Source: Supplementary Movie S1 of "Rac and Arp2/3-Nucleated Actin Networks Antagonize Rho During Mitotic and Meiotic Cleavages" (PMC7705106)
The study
The authors change the activity of the small GTPases Rho and Rac and of the Arp2/3 complex, which nucleates branched actin, in early sea urchin embryos and sea star oocytes, and film actin and cell division.

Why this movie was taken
It is the unperturbed baseline for later treatments. A fertilized sea urchin egg, with its fertilization envelope removed, was injected with recombinant Lifeact-GFP, which labels actin filaments (shown in white), and filmed around the first mitotic division. Lifeact labels filaments in the cortex and cytoplasm, a rim around the nucleus before nuclear envelope breakdown, and surface microvilli with their rootlets. One panel, a single confocal plane, 112 frames, 20 s apart (about 37 min if every frame is included). No clock or scale bar is printed. The movie caption gives the species as Lytechinus pictus; the related figure legend says L. variegatus, so the species is not fully certain.

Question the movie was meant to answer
Where is filamentous actin found in the cell, and does its distribution or the cell surface change over the course of the first division?

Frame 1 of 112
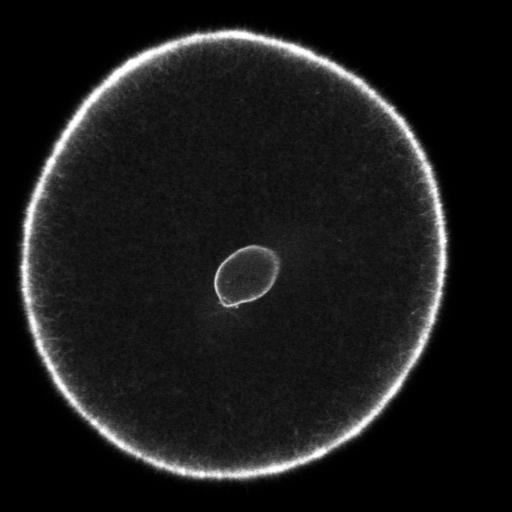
The zygote is still before nuclear envelope breakdown, in late interphase or prophase: a Lifeact-labelled rim encloses an intact nucleus near the cell centre. The nucleus is oval and drawn to a point at one end, where faint filaments fan into the cytoplasm. A centrosome probably sits there and its microtubules pull on the envelope, but microtubules are unlabelled, so this is a guess.

Most detectable filamentous actin lies in the cortex, a continuous shell of similar strength all around the still-round cell. Its outer edge is finely fuzzy, as expected of a surface packed with short microvilli, and thin filaments run inward from it, consistent with microvillar rootlets. The deeper cytoplasm gives only a weak, diffuse signal, which may mix sparse filaments with unbound probe.

In sea urchin eggs generally, fertilization triggers actin assembly that lengthens the microvilli and stiffens the cortex. After anaphase, the spindle's asters direct active Rho to the equator, where formins and myosin II build the contractile ring, while Rac and Arp2/3 promote branched networks. This unperturbed cell shows how the balance normally plays out: whether cortex, rootlets and microvilli are remodelled as the cell enters mitosis and divides. No equatorial enrichment or furrow is present yet.

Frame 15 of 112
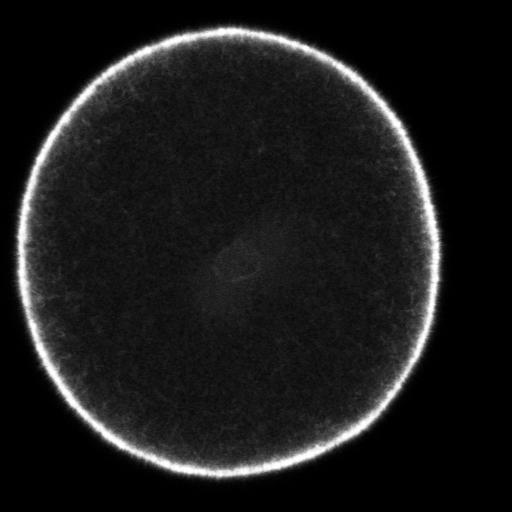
The zygote is entering mitosis. Its nucleus buckles inward beside the pointed end within about 40 s and crumples near the opposite end too by about 3 min. Its Lifeact rim dims from the outset, losing about half its signal in 2 min and leaving a faint, smaller outline. This fits nuclear envelope breakdown driven by Cdk1, with perinuclear actin disassembling as the lamina and pores come apart. Focus drift could dim the rim but would not readily explain the dents. Microtubules from a centrosome at each end probably push or pull on the weakening envelope.

Two diffuse zones now flank the nuclear remnant. The one at the formerly pointed end was already faintly present at the start, which supports a centrosome there. They probably mark the poles of the forming spindle, where sparse actin or free probe collects as yolk is excluded.

The cortex flattens slightly on one side, then rounds up again, and stays continuous with no equatorial enrichment. Its outer fringe looks somewhat smoother, and the inward filaments become less neatly radial, suggesting early rootlet remodelling, though the change is small.

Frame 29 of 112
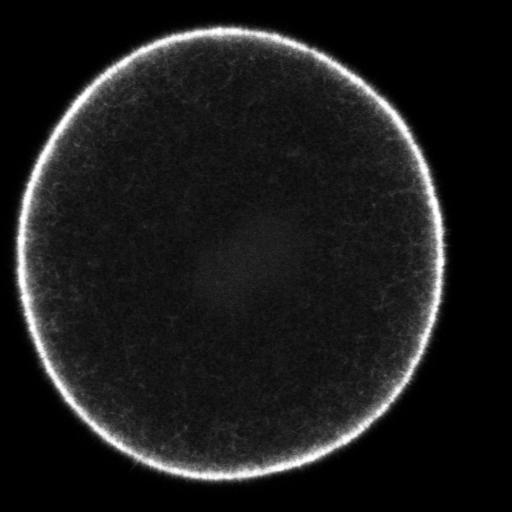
The zygote completes nuclear envelope breakdown and probably assembles its spindle. The last of the Lifeact rim shrinks to a short streak within about 40 s and is gone by roughly two minutes. The two zones beside it merge into one elongated, diffuse area along the same oblique axis, as expected if a spindle now occupies the centre and excludes yolk. Its smooth texture suggests free probe or very sparse actin rather than bundled filaments, but without labelled microtubules or chromosomes I cannot tell prometaphase from metaphase.

Meanwhile, filaments beneath the cortex gradually become easier to see, reaching deeper as wavy, sometimes branching-looking strands around most of the periphery. This strengthens the earlier hint of remodelling: rootlets may be elongating or filaments may be released inward, though a single plane cannot separate growth from movement.

The cell keeps its slightly oval outline, without measurable mitotic rounding, and its cortex stays continuous, without equatorial enrichment or a furrow. A few fine projections stand out from the surface, but the fringe as a whole has not lengthened.

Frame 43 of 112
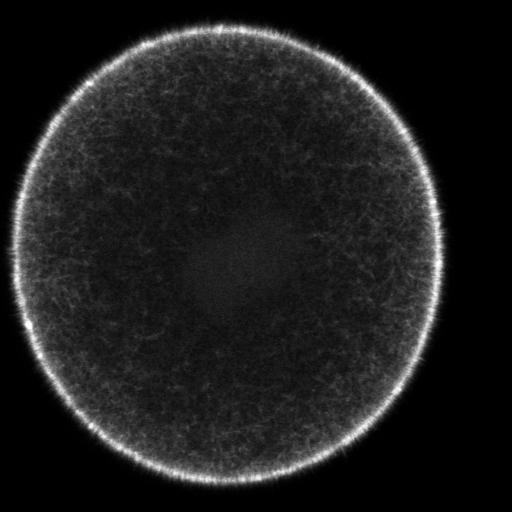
The zygote is shifting filamentous actin from a compact cortical shell toward a deeper network. The cortex begins to lose its even, dense look over the first two minutes or so. Over the last 100 s, wavy strands multiply beneath it and spread toward the spindle region. Because the cortex dims, by about a fifth, as the cytoplasm brightens, bleaching cannot explain both. Rootlet growth, new cytoplasmic assembly or filament release from the cortex could each contribute, probably as mitotic kinase activity changes. The network has no preferred side, so it is not yet patterned by the spindle.

The surface changes too: the cortex becomes finely striated and beaded, with short projections now visible around most of the edge. Microvilli are probably starting to lengthen, or becoming more distinct as the cortex between them dims.

The central filament-poor area grows slightly and looks more two-lobed, which may mean that the asters are enlarging near anaphase. The cell keeps its slightly oval outline, without equatorial enrichment or a furrow.

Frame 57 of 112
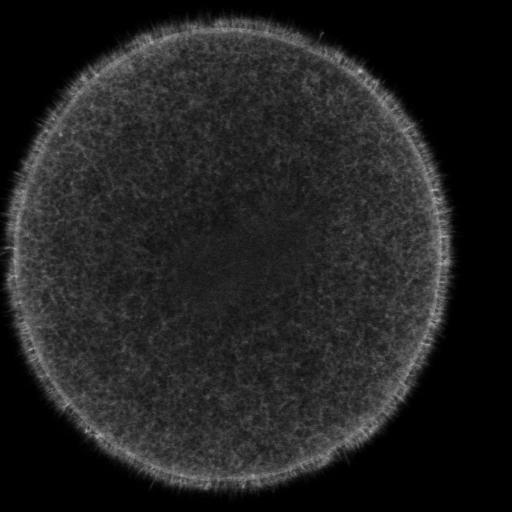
The zygote lengthens its microvilli all over its surface while cortical actin thins and a filament network fills the cytoplasm. Over about five minutes the beaded cortex widens, then resolves into a palisade of fine projections standing on a thin cortical line. The cell body keeps nearly the same diameter, so these projections really extend outward, supporting the earlier hint of lengthening. Their actin cores probably grow by tip polymerisation, perhaps using actin freed as the cortex thins, but subunit movement is not visible.

Inside, the wavy strands become a dense, fine mesh that reaches the spindle region. That region, formerly slightly brighter than its surroundings, now looks darker, so filaments are largely absent there; its earlier glow was probably mostly free probe.

Both changes occur around the whole cell, which suggests a cell-cycle signal rather than local spindle cues. The zygote may be near anaphase, but no convincing furrow or equatorial enrichment is visible.

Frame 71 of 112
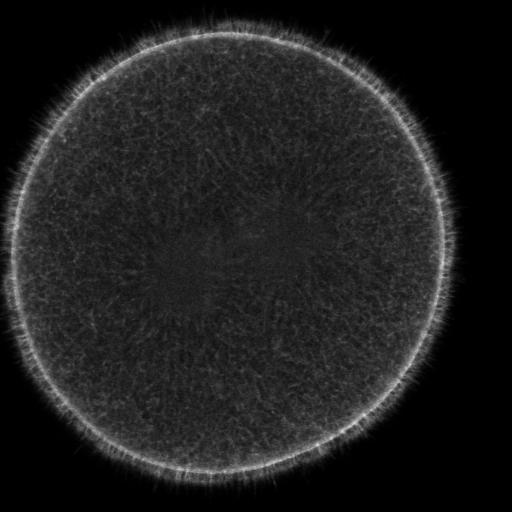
The zygote appears to be in anaphase, and its actin is becoming organised by the spindle's asters. Within about 100 s, filaments near the poles begin to point radially. By the end, radial strands surround two separating filament-poor lobes, probably the aster centres, and the central area between them narrows. Growing astral microtubules probably align or carry the filaments, though they are unlabelled; in frog egg extract, astral microtubules and actin do move outward together (PMC7759381).

The cortex dims for about 80 s more, while the mesh is densest, and then reassembles. Over the last 3 min its thin line sharpens and brightens by about 40% beneath still-long microvilli, while the cytoplasmic mesh thins and dims. This reverses the earlier shift inward, and bleaching cannot explain a brightening cortex. Outward transport and new cortical polymerisation could both contribute, probably as Cdk1 activity falls. Rho may aid the cortical part: in this study's Rho-inhibited embryo (movie S2) the mesh still turns radial and fades, but the cortical line recovers little.

The cell shortens slightly across the spindle axis, and the cortex flattens on one side near the expected equator. Contraction may be starting, but actin strengthens around the whole cell, without a clear equatorial band or furrow.

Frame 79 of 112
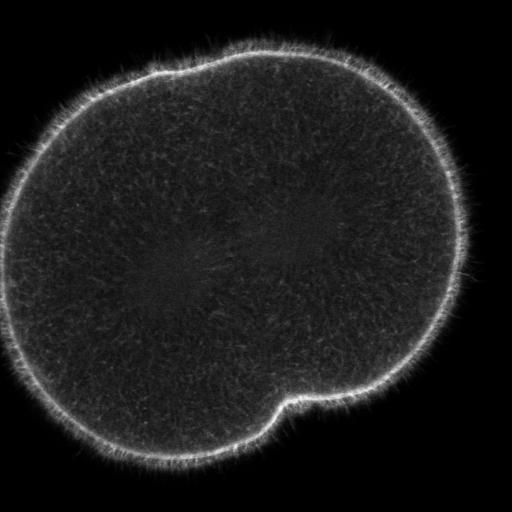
The zygote begins cytokinesis, closing a contractile furrow across the equator. The side that had flattened keeps flattening for about a minute, dents by roughly 80 s, and folds in sharply over the last minute. The opposite side follows about a minute later and stays shallow. The two dents lie on a line that bisects the space between the filament-poor lobes, which supports these being aster centres. The lobes also move further apart as the cell lengthens along the spindle axis, consistent with late anaphase or telophase.

Cortical actin becomes 40 to 50% brighter on both sides of the equator than elsewhere, the first convincing equatorial enrichment. It is already about a quarter brighter when the first dent appears and the other side is still unindented, so folding alone does not explain it, although compaction could add to it. Probably active Rho drives formin and myosin II there. Elsewhere the cortical line stays about as bright while the cytoplasmic mesh keeps thinning, so the global return of actin to the cortex levels off as the equator takes over.

Microvilli persist everywhere, including at the furrow, but the fringe becomes slightly shorter and denser, perhaps the start of retraction.

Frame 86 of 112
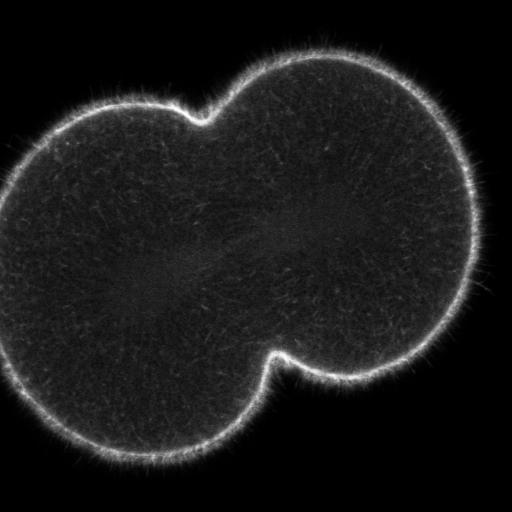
The zygote drives its furrow inward from both sides, narrowing the equator by nearly a third in about 140 s. The side that lagged now ingresses about as fast as the leading side and turns from a shallow bend into a sharp notch. This fits a ring closing around the whole equator after an uneven start, although a single plane shows only two points on it.

Cortical actin is strongest at both furrow tips, which strengthens the case for a contractile ring. Formin-built filaments and myosin II probably generate the force, though neither is labelled, and compaction of the cortex could still contribute.

The two filament-poor lobes move apart and stretch toward each other, as expected if the asters separate while a midzone remains between them. Some sparse filaments between the furrows lie roughly along the spindle axis, probably aligned by microtubules or by flow.

The cytoplasmic mesh thins further, while microvilli shorten into a denser fringe, supporting the earlier suggestion of retraction.

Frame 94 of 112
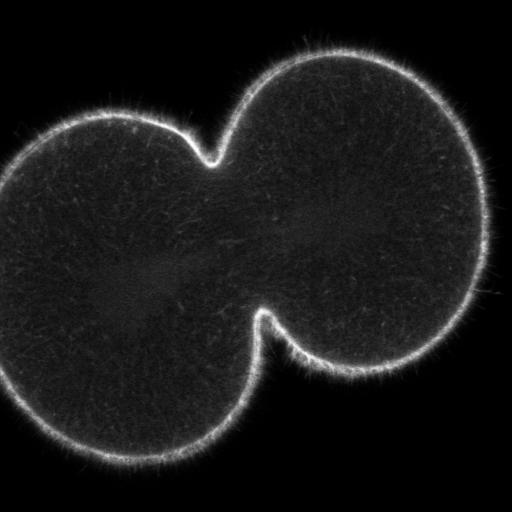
The zygote keeps closing its ring at a steady pace, a little slower than at first: the equator narrows by a little over a third in 160 s, with both furrow tips advancing by similar amounts. The two sides now ingress equally, so the early lag affected when furrowing started rather than how fast it proceeds.

Each tip becomes a tight, brightly labelled bend, while the flanks swing toward each other and the two halves round up. This fits a narrow contractile ring pulling in a passive cortex. The microvillar fringe still lines the flanks but cannot be resolved at the tips. At the leading furrow, hazy signal begins to fill the bottom of the narrowing notch, so microvilli from the two facing walls are probably starting to overlap there.

The smooth lobes move further apart. They look slightly brighter than their surroundings again, probably because free probe fills yolk-poor asters as the surrounding mesh keeps thinning. Sparse filaments in the narrowing bridge still run roughly pole to pole. Elsewhere the fringe shortens a little more, consistent with retraction, and the cortex stays continuous.

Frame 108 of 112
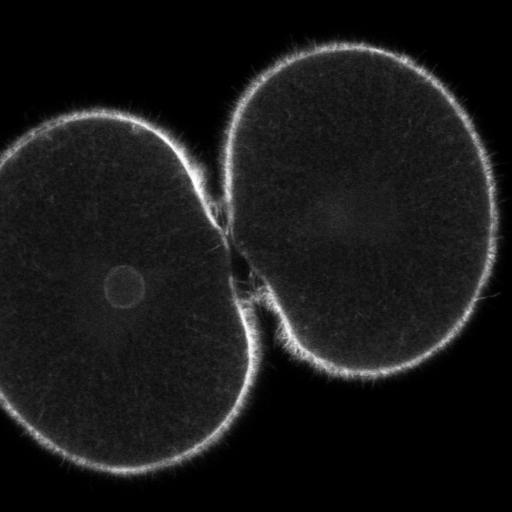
The zygote completes its furrow in this plane and becomes two daughters. The gap between furrow tips narrows at the earlier steady pace for about 2 min, then closes within another minute. A haze spans the gap just before an actin-rich line joins the tips, so an off-centre ring may be sweeping through the plane, which would exaggerate this late acceleration; a skipped time point could too. Fine strands already bridge the leading furrow's facing walls before the tips meet, so they are probably interdigitated microvilli rather than retraction fibres. After contact, a dark cleft opens between these strands and the joined tips. Abscission cannot be judged, because a bridge may persist out of plane.

One daughter meanwhile rebuilds its nucleus: a faint disc appears within the smooth astral zone before the tips meet, then gains a sharp Lifeact rim and enlarges slightly. This reverses the earlier rim loss and fits interphase entry as Cdk1 activity stays low. The sister nucleus is probably out of plane.

The cytoplasmic mesh is now nearly gone, and the outer cortices form a narrow band beneath a short fringe. The arrangement resembles the pre-mitotic one, but the band is only about 60% as bright.

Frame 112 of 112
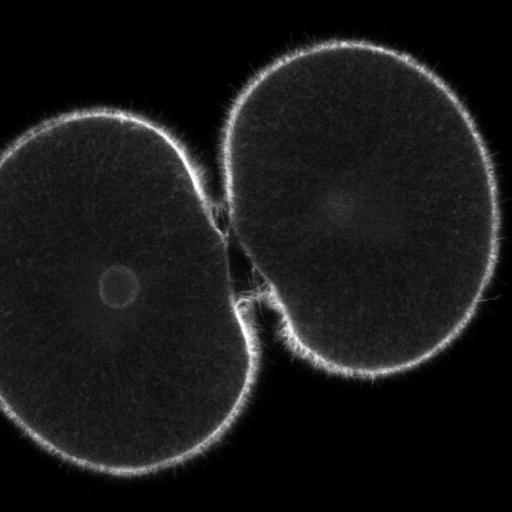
The two daughters are separating along their new contact, and their outer cortical actin stays in its interphase-like arrangement. Over 80 s the cleft between them widens and lengthens, about doubling its area, while they still touch at one end and remain linked by tangled microvilli at the other. The walls facing the cleft have a thin, faint Lifeact line, about half as bright as the outer surfaces, and few projections. They dim as they part from the bright joined line, which favours actin loss as the ring disassembles or thinning by stretch. In sea urchin embryos generally, exocytosis adds new membrane to the furrow late in cytokinesis, and such membrane could also contribute. Abscission still cannot be judged.

The rebuilt nucleus keeps its rim and size but shifts slightly away from the contact, perhaps pulled by its aster. The sister's diffuse central glow sharpens slightly, perhaps an aster centre or a nucleus just out of plane.

Across the division, filamentous actin thus shifted from cortex to cytoplasmic network and partly back. Microvilli lengthened, and the cortex began to recover, before the furrow formed; the microvilli shortened only as it ingressed.

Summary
The zygote redistributes its actin with the cell cycle, then builds a furrow upon that changing background. At the start, filaments concentrate in a dense cortex with short rootlets and around the nucleus. The nuclear Lifeact rim dims from the first frames and is gone by about 7 min, as the envelope breaks down. From about 9 to 20 min the cortex dims, a wavy network fills the cytoplasm and microvilli lengthen all around the cell. From about 20 min filaments radiate around two filament-poor lobes, probably asters; the network then fades and the cortex brightens again, levelling off at about 25 min. Furrowing then starts on one side, the other side following about a minute later, with actin enriched on both sides of the equator. Actin-rich tips, probably parts of a formin- and myosin-II-driven ring, meet in this plane near 34 min. Microvilli shorten only as the furrow ingresses. By 37 min the daughters are separating and one has a visible Lifeact-rimmed nucleus; abscission cannot be judged.

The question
The movie clearly shows that actin distribution and the cell surface both change. Filaments occupy the cortex, short rootlets and nuclear rim (frame 1), then a cytoplasmic network (frames 43 to 71) and long microvilli (frames 57 to 75). They then return to the cortex (frames 63 to 75) and concentrate at the furrow (frames 75 to 94). Recovery is incomplete: at frame 112 the outer cortical line is only about 60% as bright as at frame 1, though similarly narrow. The cytoplasm has not dimmed, so bleaching is an unlikely cause. The fringe is nearly as short as at the start, with a few long projections left.

The mechanism is answered only partly. One plane in one cell cannot separate new polymerisation from transport, Lifeact may miss some filaments, and cell-cycle stages are inferred. The study's other movies help, with one embryo each. With Rho inhibited (movie S2), the network still forms and fades and microvilli still lengthen, but no furrow forms, the cortical line recovers little and microvilli stay long. With constitutively active Rac (movie S3), the cortex stays dense, while the network and long microvilli largely fail to appear. Falling Rac activity is therefore a better candidate than Rho for the inward shift; Rho probably matters more for cortical recovery and the furrow.

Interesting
First, filaments become radial around the lobes before furrowing (from about frame 61), as the cortex starts to recover. Astral microtubules may align or carry actin, as they move with it in frog egg extract (PMC7759381). The pattern is clear, the cause a guess. Co-imaging microtubules, with nocodazole added in anaphase, would test whether alignment and cortical recovery need them.

Second, one side furrows about a minute before the other (frames 75 to 79), although actin is already enriched on both sides. The midpoint between the lobes looks nearly equidistant from the two sides in this plane, so spindle position is not an obvious cause; tilt out of plane or a local cortical difference could be. Once both sides move, they ingress equally. Volume imaging with an active-Rho reporter, and moving the spindle with a needle, would test this.

Third, the new walls facing the cleft are actin-poor and nearly bare (frame 112), while strands that bridged the facing walls before the furrow closed still link the daughters. The walls dim as they part, which favours actin loss or stretching, but newly inserted membrane could also lack microvilli. A membrane dye applied before furrowing, plus an exocytosis reporter, could distinguish old from new membrane.

